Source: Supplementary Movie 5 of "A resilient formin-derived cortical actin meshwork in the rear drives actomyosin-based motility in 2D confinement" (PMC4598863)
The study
The authors study ForA, a formin of the amoeba Dictyostelium discoideum, and ask what it does to actin and what part it plays in the cell cortex and in cell migration. They combine test-tube work on purified proteins with imaging of mutant cells.

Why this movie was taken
It is part of the biochemical characterisation of ForA. There are no cells. Purified rabbit skeletal muscle actin (1 µM, 10% labelled with the dye Atto488) is put into a coated flow chamber and filmed by TIRF microscopy, which shows fluorescent actin near the glass; bright lines are single actin filaments. Three panels side by side: left, actin alone; middle, with 10 nM ForA-C; right, with 100 nM ForA-C. ForA-C is a recombinant C-terminal piece of ForA (residues 635–1,218) without the N-terminal regulatory region. The caption does not mention profilin for this movie. Each panel is 80 × 80 µm. Printed clock in min:s, 00:00 to 04:58, about 2 s per frame. Scale bar 10 µm.

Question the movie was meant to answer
Does ForA-C affect the formation of actin filaments from purified actin, and does its concentration matter?

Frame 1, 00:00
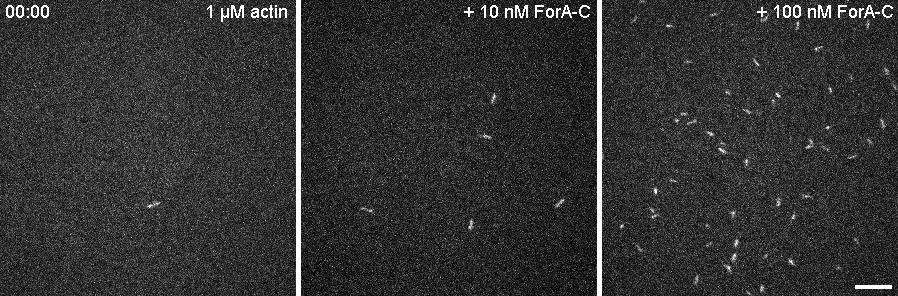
Purified actin is assembling here without a cell. Monomers join into filaments, but spontaneous starts are rare because actin dimers and trimers fall apart before a stable nucleus forms. Once a nucleus survives, it elongates mainly at its fast-growing barbed end. Formins generally lower this barrier: their paired FH2 domains stabilise a nucleus and then stay on the barbed end, where they can slow growth unless profilin-actin is supplied through FH1. ForA-C lacks the N-terminal regulatory region, so it is probably free of autoinhibition. The test separates two activities: filament number reports nucleation, while lengthening reports elongation.

Nucleation already differs at clock zero. Actin alone has produced one visible filament, 10 nM ForA-C has five, and 100 nM has roughly fifty, which fits dose-dependent nucleation. All are short, about 1–3 µm, so assembly is young. At the barbed-end rate known for 1 µM muscle actin, 3 µm takes roughly two minutes, so polymerisation probably began during mixing and loading. Many filaments at 100 nM look shorter than the lone control filament, perhaps because of slower elongation or later birth; one frame cannot tell. TIRF counts only filaments near the glass, so better surface capture by ForA-C remains an alternative.

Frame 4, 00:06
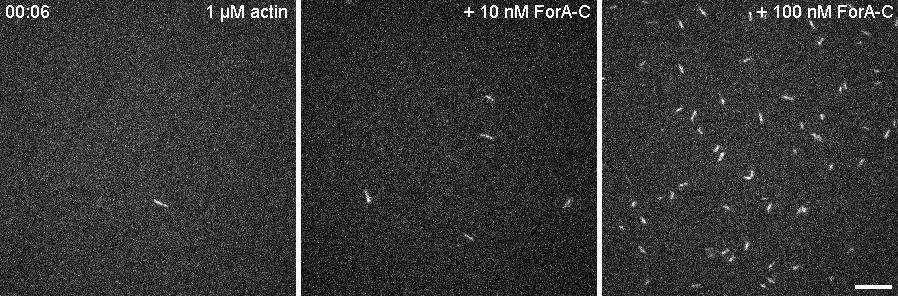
The filaments have assembled but are still mobile, and over these six seconds their main activity is thermal motion rather than visible growth. The lone control filament and all five at 10 nM ForA-C swing through large angles between frames and drift by up to a few micrometres. Those at 100 nM also swing and drift. That suits short, stiff rods held only loosely near the glass, perhaps by a single contact. Because actin alone does the same, ForA-C is not needed for the motion. The filaments at 100 nM are not obviously pinned more firmly either, which slightly weakens the surface-capture alternative without ruling it out.

Filament number stays at one, five and roughly fifty, so no new nucleation is discernible. Elongation cannot be judged yet: at the known barbed-end rate a filament would add only about 0.15 µm in this time, less than a pixel. The hooked shape at 100 nM is probably two filaments touching, since actin is too stiff to bend so sharply.

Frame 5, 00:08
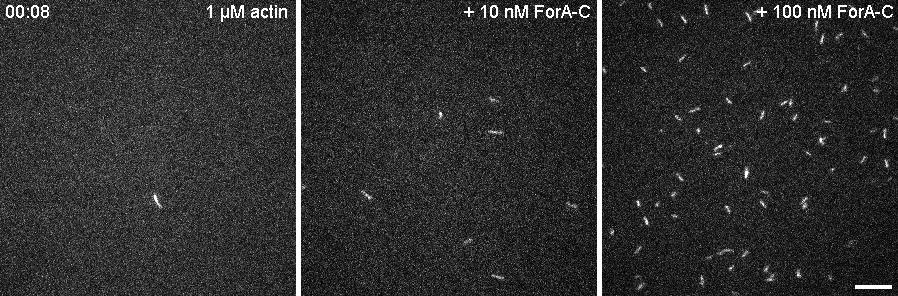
Filaments that assembled out of view are now reaching the glass. With 10 nM ForA-C, two more filaments join the original five, and a possible third lies at the field edge. One newcomer is already about 3 µm long, whereas the known barbed-end rate would add only about 0.05 µm in these two seconds. It therefore was not nucleated here just now, and probably diffused from solution into the thin layer TIRF illuminates. Filament number thus reports surface arrival as well as nucleation, so the capture alternative stays open.

Actin alone still has its single filament, now reoriented, and 100 nM ForA-C still shows roughly fifty, so the dose order holds. At 100 nM the hooked object has become a compact, brighter rod in the same place, as expected if two touching filaments swung into overlap. Whether they are bound together, perhaps by ForA-C, or only crossing by chance cannot be told yet.

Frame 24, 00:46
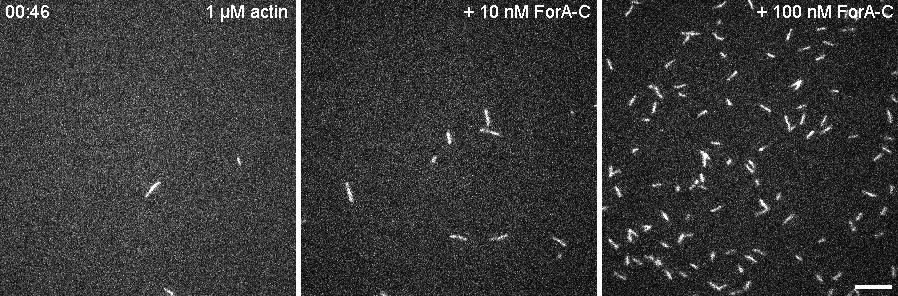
Polymerisation is now visible as both more filaments and longer ones. At 100 nM ForA-C the count climbs steadily from roughly fifty to about ninety in 38 seconds. Actin alone goes from one to three, one lying at the field edge, and 10 nM reaches about nine or ten. Many newcomers at 100 nM are short, which fits continuing nucleation, although some may have diffused in from solution.

The main control filament has lengthened from just under 4 to just over 5 µm, about 40 nm per second or 15 subunits per second, somewhat faster than the barbed-end rate usually quoted for 1 µM actin. The leftmost long filament at 10 nM has gained about as much, so ForA-C is not obviously slowing it; its barbed end may simply carry no formin. At 100 nM, typical filaments gain only about half a micrometre over the same time. Recent births pull that figure down, but slower elongation at formin-bound ends is a real possibility.

Filaments at 100 nM increasingly meet in V-shapes and small clusters. Crowding could explain this, but cross-linking by ForA-C is possible if the contacts persist.

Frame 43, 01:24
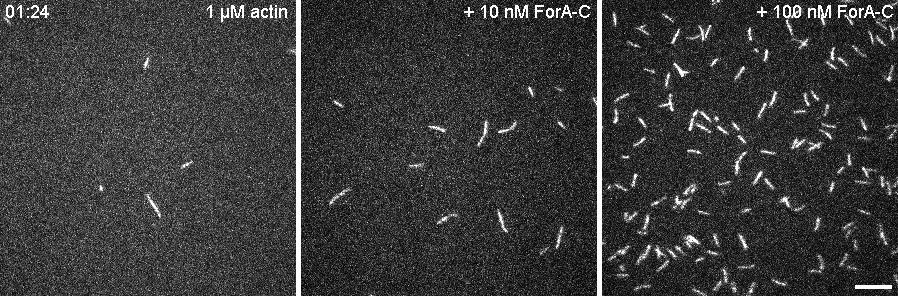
Elongation continues while filament number keeps rising in the same dose order. Actin alone now has four clear filaments, 10 nM ForA-C about twelve to fourteen, and 100 nM well over one hundred. One control newcomer is a dim speck, a plausible young filament; another is already about 3 µm long, so it probably diffused in from solution.

The main control filament has grown from just over 5 to nearly 7 µm. The long filaments at 10 nM that can be followed gain about 1.5 µm, the control rate, so these ends are probably free of formin or little slowed by it. At 100 nM, filaments have lengthened too, but those that can be followed gain only about half as much, and most remain about 3–4.5 µm. Because single filaments lag, later birth alone does not explain the short lengths; slower formin-bound ends or monomer depletion could.

Contacts at 100 nM keep rearranging, and a tight group at 01:18 has opened out six seconds later. This weakens stable cross-linking by ForA-C and favours chance encounters among crowded, mobile filaments.

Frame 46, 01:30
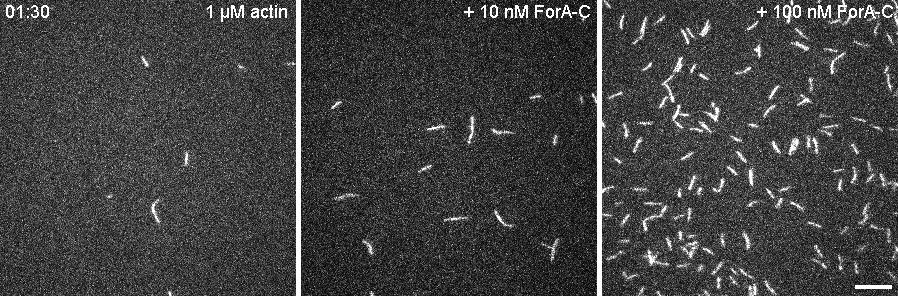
Over these six seconds, thermal motion and arrival from solution dominate. With 10 nM ForA-C, a filament appears low in the field, already about 2–3 µm long, and looks longer and curved two seconds later. That is far faster than polymerisation, so it probably tipped into the TIRF layer. Actin alone gains a faint filament and another at the field edge, whereas 100 nM stays well above one hundred. Growth of about 0.25 µm, at the rate of the main control filament, would go unseen.

The main control filament goes from straight to clearly bent within two seconds. At about 7 µm it approaches actin's known persistence length of roughly 10 µm, so thermal bending suffices and ForA-C is not required.

At 100 nM, an end-to-end pair separates, and an arc about 8 µm long is gone two seconds later; it was probably two filaments briefly aligned. One neighbouring group stays together throughout and compacts, so occasional ForA-C cross-linking remains possible, but nearby loose anchoring could also hold it there.

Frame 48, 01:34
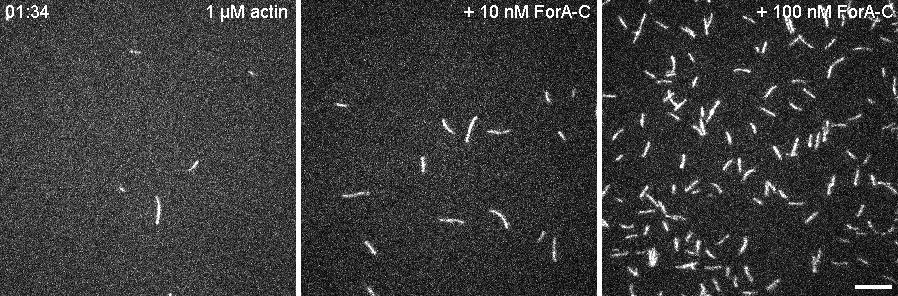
Thermal motion again dominates these four seconds, with no discernible net nucleation. Actin alone keeps its five main filaments and loses only one drifting across the field edge, 10 nM ForA-C holds about fifteen, and 100 nM stays well above one hundred. Growth of about 0.1 µm would be invisible.

The main control filament straightens within two seconds and then bows slightly the opposite way. Its earlier bend was therefore a reversible elastic fluctuation, with no sign of a kink or break.

Contacts also open. At 10 nM, two filaments that crossed near the lower edge separate and stay apart. At 100 nM, a thick, bright rod resolves into one filament with a shorter piece angled from its lower end, so it was probably two overlapping filaments. Both favour transient encounters over stable cross-linking by ForA-C. One bright cluster in the crowded lower-left part of the 100 nM field does stay in place; bundling or closely spaced surface contacts could explain it.

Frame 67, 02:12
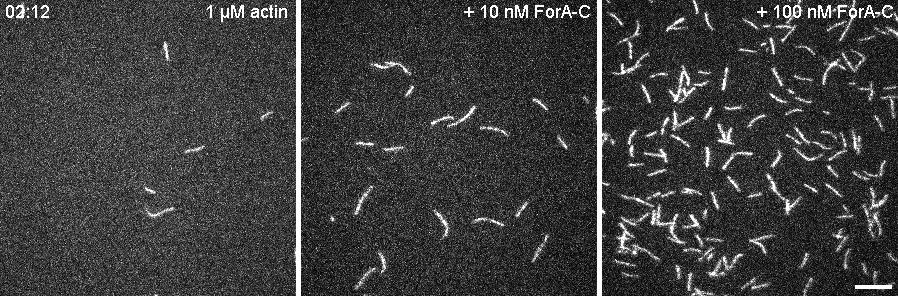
Elongation dominates these 38 seconds, while new visible starts depend on ForA-C. Actin alone keeps the same five filaments, but they lengthen: the dim short one goes from about 1.5 to 3 µm, supporting its reading as a young filament, and the main one from a little over 7 to nearly 9 µm. That is about 1.5 µm each, or 40 nm per second. With 10 nM ForA-C, followed filaments grow at the same rate, and the count rises from about fifteen to eighteen or twenty; one newcomer was already several micrometres long, so it probably came from solution.

At 100 nM, filaments that can be followed gain only about 0.9 µm, little more than half the control gain. Partial slowing by ForA-C on barbed ends would explain this; formins without profilin slow elongation by anything from 5 to 95% in other work (PMC6056239). Monomer depletion is the main alternative, but followed filaments grow no more slowly now than in the first minute. Few very short filaments remain, perhaps because most nucleation happened earlier.

Some V-shaped groups at 100 nM seem to stay together for 20 seconds or more while their arms pivot. This tempers my earlier preference for chance encounters, although neighbouring surface anchors could also keep filaments together.

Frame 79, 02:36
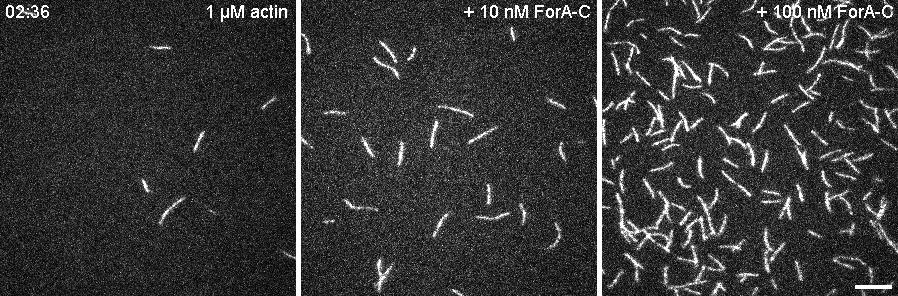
Elongation continues in all three conditions. Actin alone keeps its five established filaments, and the main one grows from about 9 to 10 µm, the 1 µm expected at its earlier pace. At 100 nM, filaments still lengthen more slowly than this. A short, dim control filament comes and goes beside the main one, and another sits at the field edge. The first could be young, but its flickering suggests it is only loosely held in the TIRF layer.

With 10 nM ForA-C the count rises from about twenty to about twenty-three to twenty-five. Several newcomers are at the field edges, so drift contributes as well as any nucleation. At 100 nM crowding prevents a reliable count, and very short filaments remain scarce, so a fresh burst of nucleation is not evident.

Contacts are mixed. At 10 nM, end-to-end pairs separate, while a lower pair stays forked for about 16 seconds. At 100 nM, one group stays together for some 20 seconds while its filaments pivot, then begins to open. This fits weak, reversible ForA-C links or neighbouring surface anchors better than rigid bundling.

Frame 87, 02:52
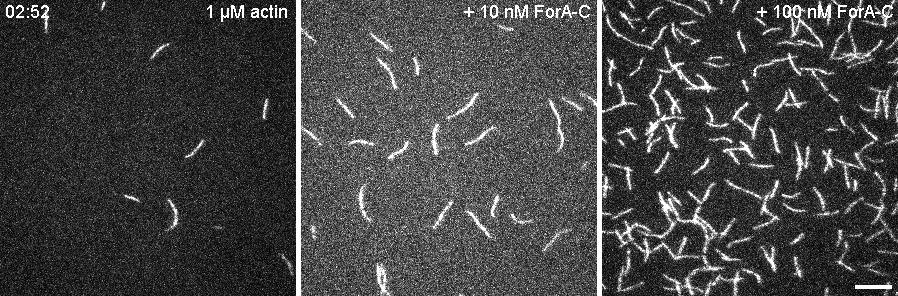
Over these 16 seconds, already formed filaments meet and part by thermal motion, with no clear burst of nucleation. With 10 nM ForA-C, a filament about 5 µm long near the right side becomes part of a line about 14 µm long within four seconds. Polymerisation would add only about 0.15 µm; at 02:48 a second filament already lies above the first, and by 02:50 the two are in line. The line is still there, bent, two seconds later. End-to-end annealing, known for pure actin, is possible, but so is a chance alignment. Two other end contacts at 10 nM open again.

The lower crossed pair swings into one thick rod and has now stayed together for about 30 seconds. This favours a side-by-side ForA-C link somewhat more, though neighbouring anchors could do the same.

Without ForA-C, the main filament curls into a hook and relaxes to an arc, again elastic bending. Two more control filaments appear at the field edge, probably arrivals. At 100 nM, filaments remain far more numerous, but crowding hides small gains.

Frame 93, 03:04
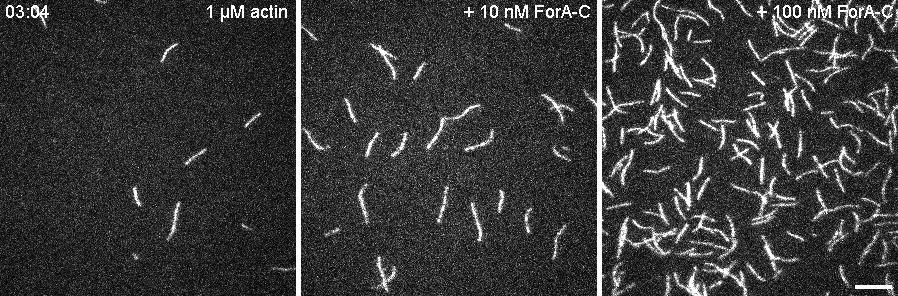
Thermal encounters again outpace assembly: 12 seconds of barbed-end growth at the control rate would add only about 0.5 µm. With 10 nM ForA-C, the 14 µm line near the right side comes apart, leaving its lower piece clearly separate. That makes the end-to-end annealing I raised earlier unlikely; it was probably two aligned filaments.

A similar junction forms centrally. Two filaments swing until their ends meet in one arc about 20 µm long, which two to four seconds later has a sharp kink at the joint. Actin rarely bends so sharply, so these are probably touching ends. Another pair nearby meets and stays forked for about six seconds. The lower pair opens from a rod into an X, which argues against stable side-by-side bundling, though a single link or nearby anchors could hold it.

Actin alone keeps its five filaments, the main one now between 10 and 11 µm. Two dim, short filaments lie near it: the one seen since 02:36 has lengthened slightly, and the other first appeared as a speck around 02:56. They may be rare young filaments. At 100 nM, filaments remain far more numerous, but no new burst is discernible.

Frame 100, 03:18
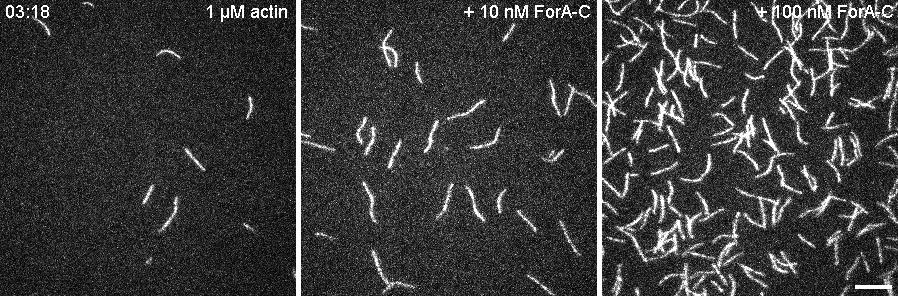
Filaments mostly keep meeting and parting by thermal motion: barbed-end growth over 14 seconds would add only about 0.55 µm at the control rate, and no new burst of nucleation is discernible. With 10 nM ForA-C, the central arc breaks at its kink by 03:12 and its pieces remain separate two seconds later, supporting touching ends rather than annealing. A newcomer at the lower edge is soon several micrometres long, so it probably arrived from solution.

Other contacts last longer. At 10 nM, an upper pair stays together throughout while its arms pivot and bow into a loop. At 100 nM, several filaments share a node for at least six seconds. Weak ForA-C links or neighbouring surface anchors fit both. Also at 100 nM, two filaments of about 5 and 6 µm join into one smooth, roughly 11 µm arc that survives two seconds; annealing is possible, but similar joints have opened.

Actin alone keeps its five filaments. Of its two dim, short ones, the one seen since 02:36 has grown from about 2 to over 3 µm, the pace of the main filament, so it is a young filament; the other may be as well. Spontaneous nucleation therefore does occur here, but rarely.

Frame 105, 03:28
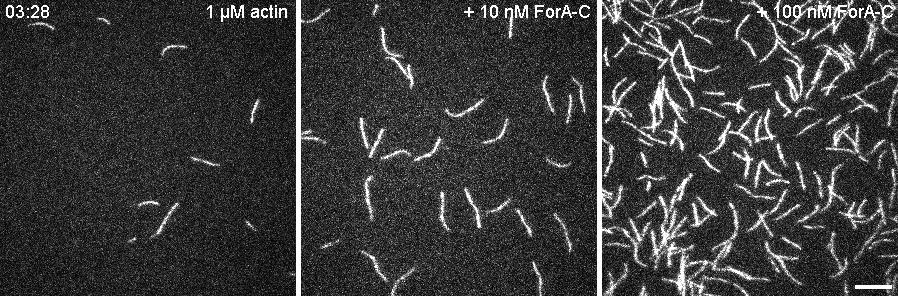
Thermal motion still does most of the visible work: ten seconds of barbed-end growth would add only about 0.4 µm at the control rate, and no new burst of nucleation is discernible in any condition.

With 10 nM ForA-C, the looped upper pair opens out while a neighbouring filament swings against it, giving an extended, kinked chain that still holds in the current frame. The kinks suggest touching or loosely linked ends rather than annealing. The forked pair at the lower edge separates.

At 100 nM, the crowded lower-left cluster persists throughout, but its filaments swing between a fan and close parallel alignment; a long branched chain beside it exists at 03:26 and is gone two seconds later. Clustering therefore lasts longer than individual contacts, as expected for weak ForA-C links, closely spaced surface anchors or simple crowding.

Actin alone keeps its five filaments, and one hooks and relaxes. Its two short filaments drift by several micrometres, so they are loosely held. The later one has still lengthened since it first showed as a speck, now to roughly 2–2.5 µm, which favours a young filament over an arrival.

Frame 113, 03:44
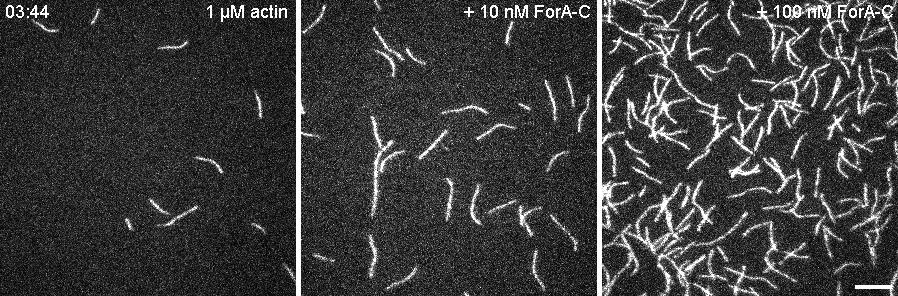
Filaments formed earlier keep meeting and parting by thermal motion; 16 seconds of barbed-end growth would add only about 0.6 µm at the control rate, and no new nucleation burst is discernible.

With 10 nM ForA-C, the upper chain I described separates by 03:38, confirming that its ends were not annealed. On the left, the forked pair swings onto the filament below, forming a line about 25 µm long that by 03:44 looks like a branched Y. Its arms already existed as separate filaments, so this is contact, not branch nucleation.

At 100 nM, a packed parallel group opens into a loose ring yet stays together, and a chain of roughly 20 µm lasts about ten seconds while it shifts, splits into parallel pieces and kinks. Repeated pivoting around persisting nodes fits weak ForA-C links, but neighbouring surface anchors or crowding could do the same.

Actin alone keeps its five filaments; the main one folds into a hook and reopens, again elastically. Its two young filaments have now grown to roughly 3.5 and 4.5 µm. The ForA-C dose order in filament number holds.

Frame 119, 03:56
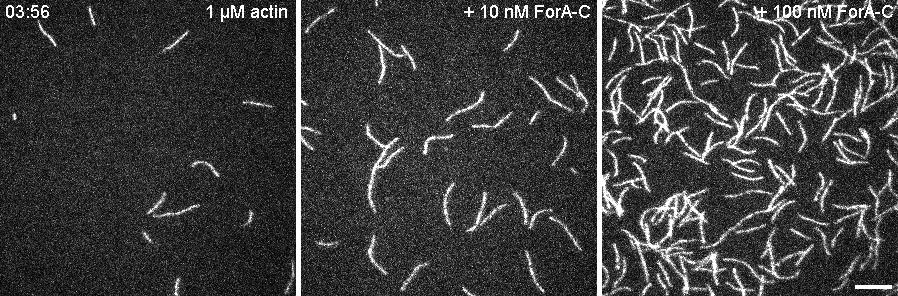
Filaments already assembled are still being rearranged by thermal motion; barbed-end growth over 12 seconds would add only about 0.5 µm at the control rate. With 10 nM ForA-C, the Y on the left comes apart at its upper joint by 03:50, then makes contact again, confirming contact between separate filaments. In the upper group, two filaments line up into one curve at 03:52, part two seconds later and touch again. Returning repeatedly to the same neighbours fits weak ForA-C links, or anchors that keep them within reach.

At 100 nM, a compact central stack splays into a fork and then loosely spaced filaments, while others gather along a diagonal strand. One line, roughly 15–20 µm long, persists throughout as it bends; this is a better annealing candidate than earlier ones, though overlapping filaments remain possible.

Actin alone gains a mobile speck that recurs over about ten seconds. It could be a young filament, a filament held end-on or an aggregate, so it is not clear evidence of nucleation.

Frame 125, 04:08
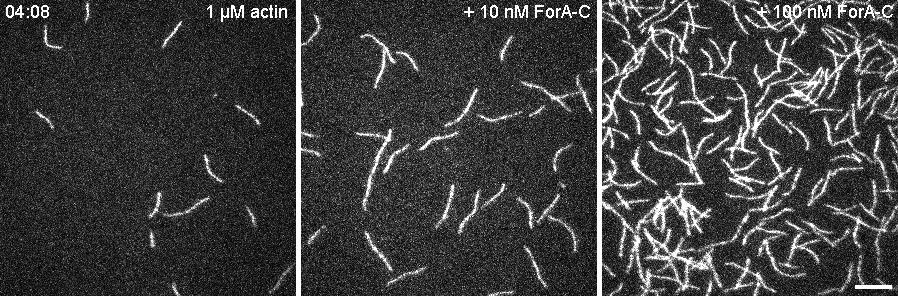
Already assembled filaments are mainly regrouping by thermal motion; barbed-end growth over 12 seconds would add only about 0.5 µm at the control rate, and no new burst of nucleation is discernible. Actin alone now gives a useful control for contact. Its main filament meets and parts from one neighbour, which also briefly touches one of the young filaments, now almost 5 µm long, near 04:02. ForA-C is therefore not needed for repeated encounters between the same neighbours; loose surface anchoring nearby could suffice. A control filament near the top also folds into an L by 04:08, so my earlier use of sharp kinks as a sign of touching ends was too confident.

A control newcomer is already about 6 µm long when it appears at 04:08, so it probably arrived from solution. With 10 nM ForA-C, the left-hand group stretches out as a side filament swings free. At 100 nM, the lower-left ring opens into a fan whose filaments pivot around a lasting apex, while a neighbouring V-shaped group disperses. Longer-lived nodes may still involve ForA-C links, but anchoring or crowding remain possible.

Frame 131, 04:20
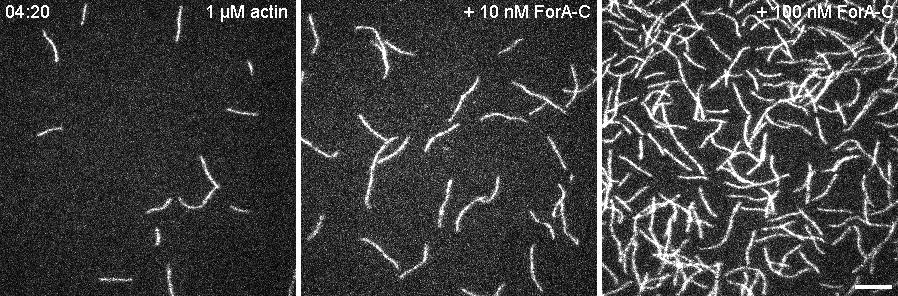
Loosely held actin filaments keep meeting by thermal motion, while 12 seconds of barbed-end growth would add only about 0.5 µm at the control rate. In actin alone, the main filament joins an upper neighbour around 04:14, and the pair is still touching, sharply bent, at 04:20; the neighbour on its other side meets it near 04:16. Contacts lasting some six seconds therefore need no ForA-C. A control filament goes from a speck to about 8 µm in four seconds, so it tipped in from solution.

With 10 nM ForA-C, two central filaments align into one line at 04:16 and part again by 04:20. A lower pair merges into an S-shaped curve by 04:20, too recently to call annealing.

At 100 nM, a V keeps its apex throughout while its arms pivot, whereas part of the fan below thins out. A strand leaves that cluster and stays a smooth arc, roughly 12–15 µm long, for about eight seconds. Annealing could explain it, as could overlap. Filament number still follows ForA-C dose, with no new nucleation burst discernible.

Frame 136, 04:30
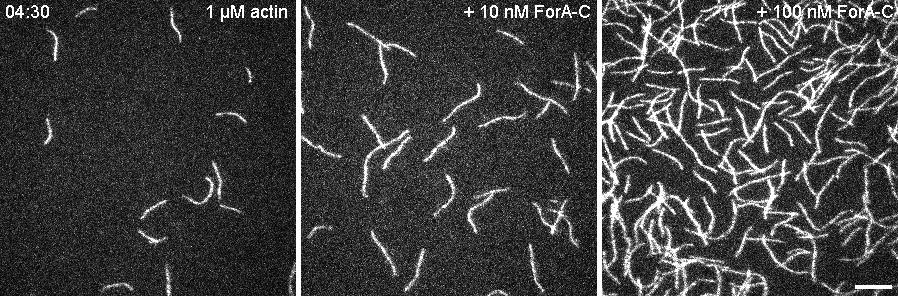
Control filaments stay in contact long enough here to set a firm baseline for the ForA-C conditions. In actin alone, the main filament and its upper neighbour stay touching or very close from about 04:14 to 04:28 while flexing and pivoting, then part by 04:30 as the main one curls into a hook. A contact of roughly 14 seconds without formin further weakens persistence as evidence for ForA-C cross-linking. A lower control filament seems to lengthen from about 4 to 7 µm, far beyond the 0.4 µm that barbed-end growth would add, so it settled into the TIRF layer or another filament came to overlap it.

With 10 nM ForA-C, the S-shaped curve opens into a fork from 04:24, showing overlap rather than annealing. The upper group regathers into a Y made of existing filaments.

At 100 nM, a smooth arc, probably the strand noted earlier, survives throughout while bending, so annealing remains possible there. Filament number keeps its ForA-C dose order, with no new nucleation burst discernible.

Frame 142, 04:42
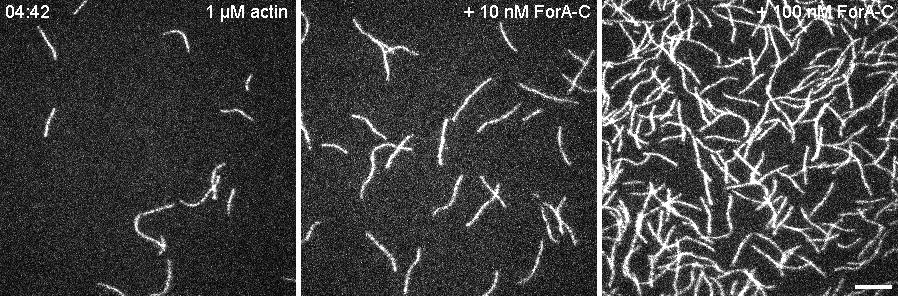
Contact between loosely held filaments remains the main process; 12 seconds of barbed-end growth would add only about 0.5 µm at the control rate. Actin alone now forms the kind of assembly I had mostly weighed in the ForA-C conditions. Its main filament swings alongside the upper neighbour by 04:36 and stays with it, while two filaments below close into a hook. By 04:42 the hook meets the main filament, giving a kinked chain over 20 µm long. Chains of touching filaments therefore need no ForA-C.

With 10 nM ForA-C, two central filaments come nearly end to end by 04:40, while the left-hand group loses its upper arm. The upper Y loosens around 04:36 and regathers.

At 100 nM, separate pieces line up into a strand of roughly 25–30 µm by 04:40–04:42. A U-shaped arc nearby shows a gap at 04:36 and looks continuous again by 04:40; if this is the arc I followed before, annealing is less likely. Filament number, not chaining, still distinguishes the ForA-C doses.

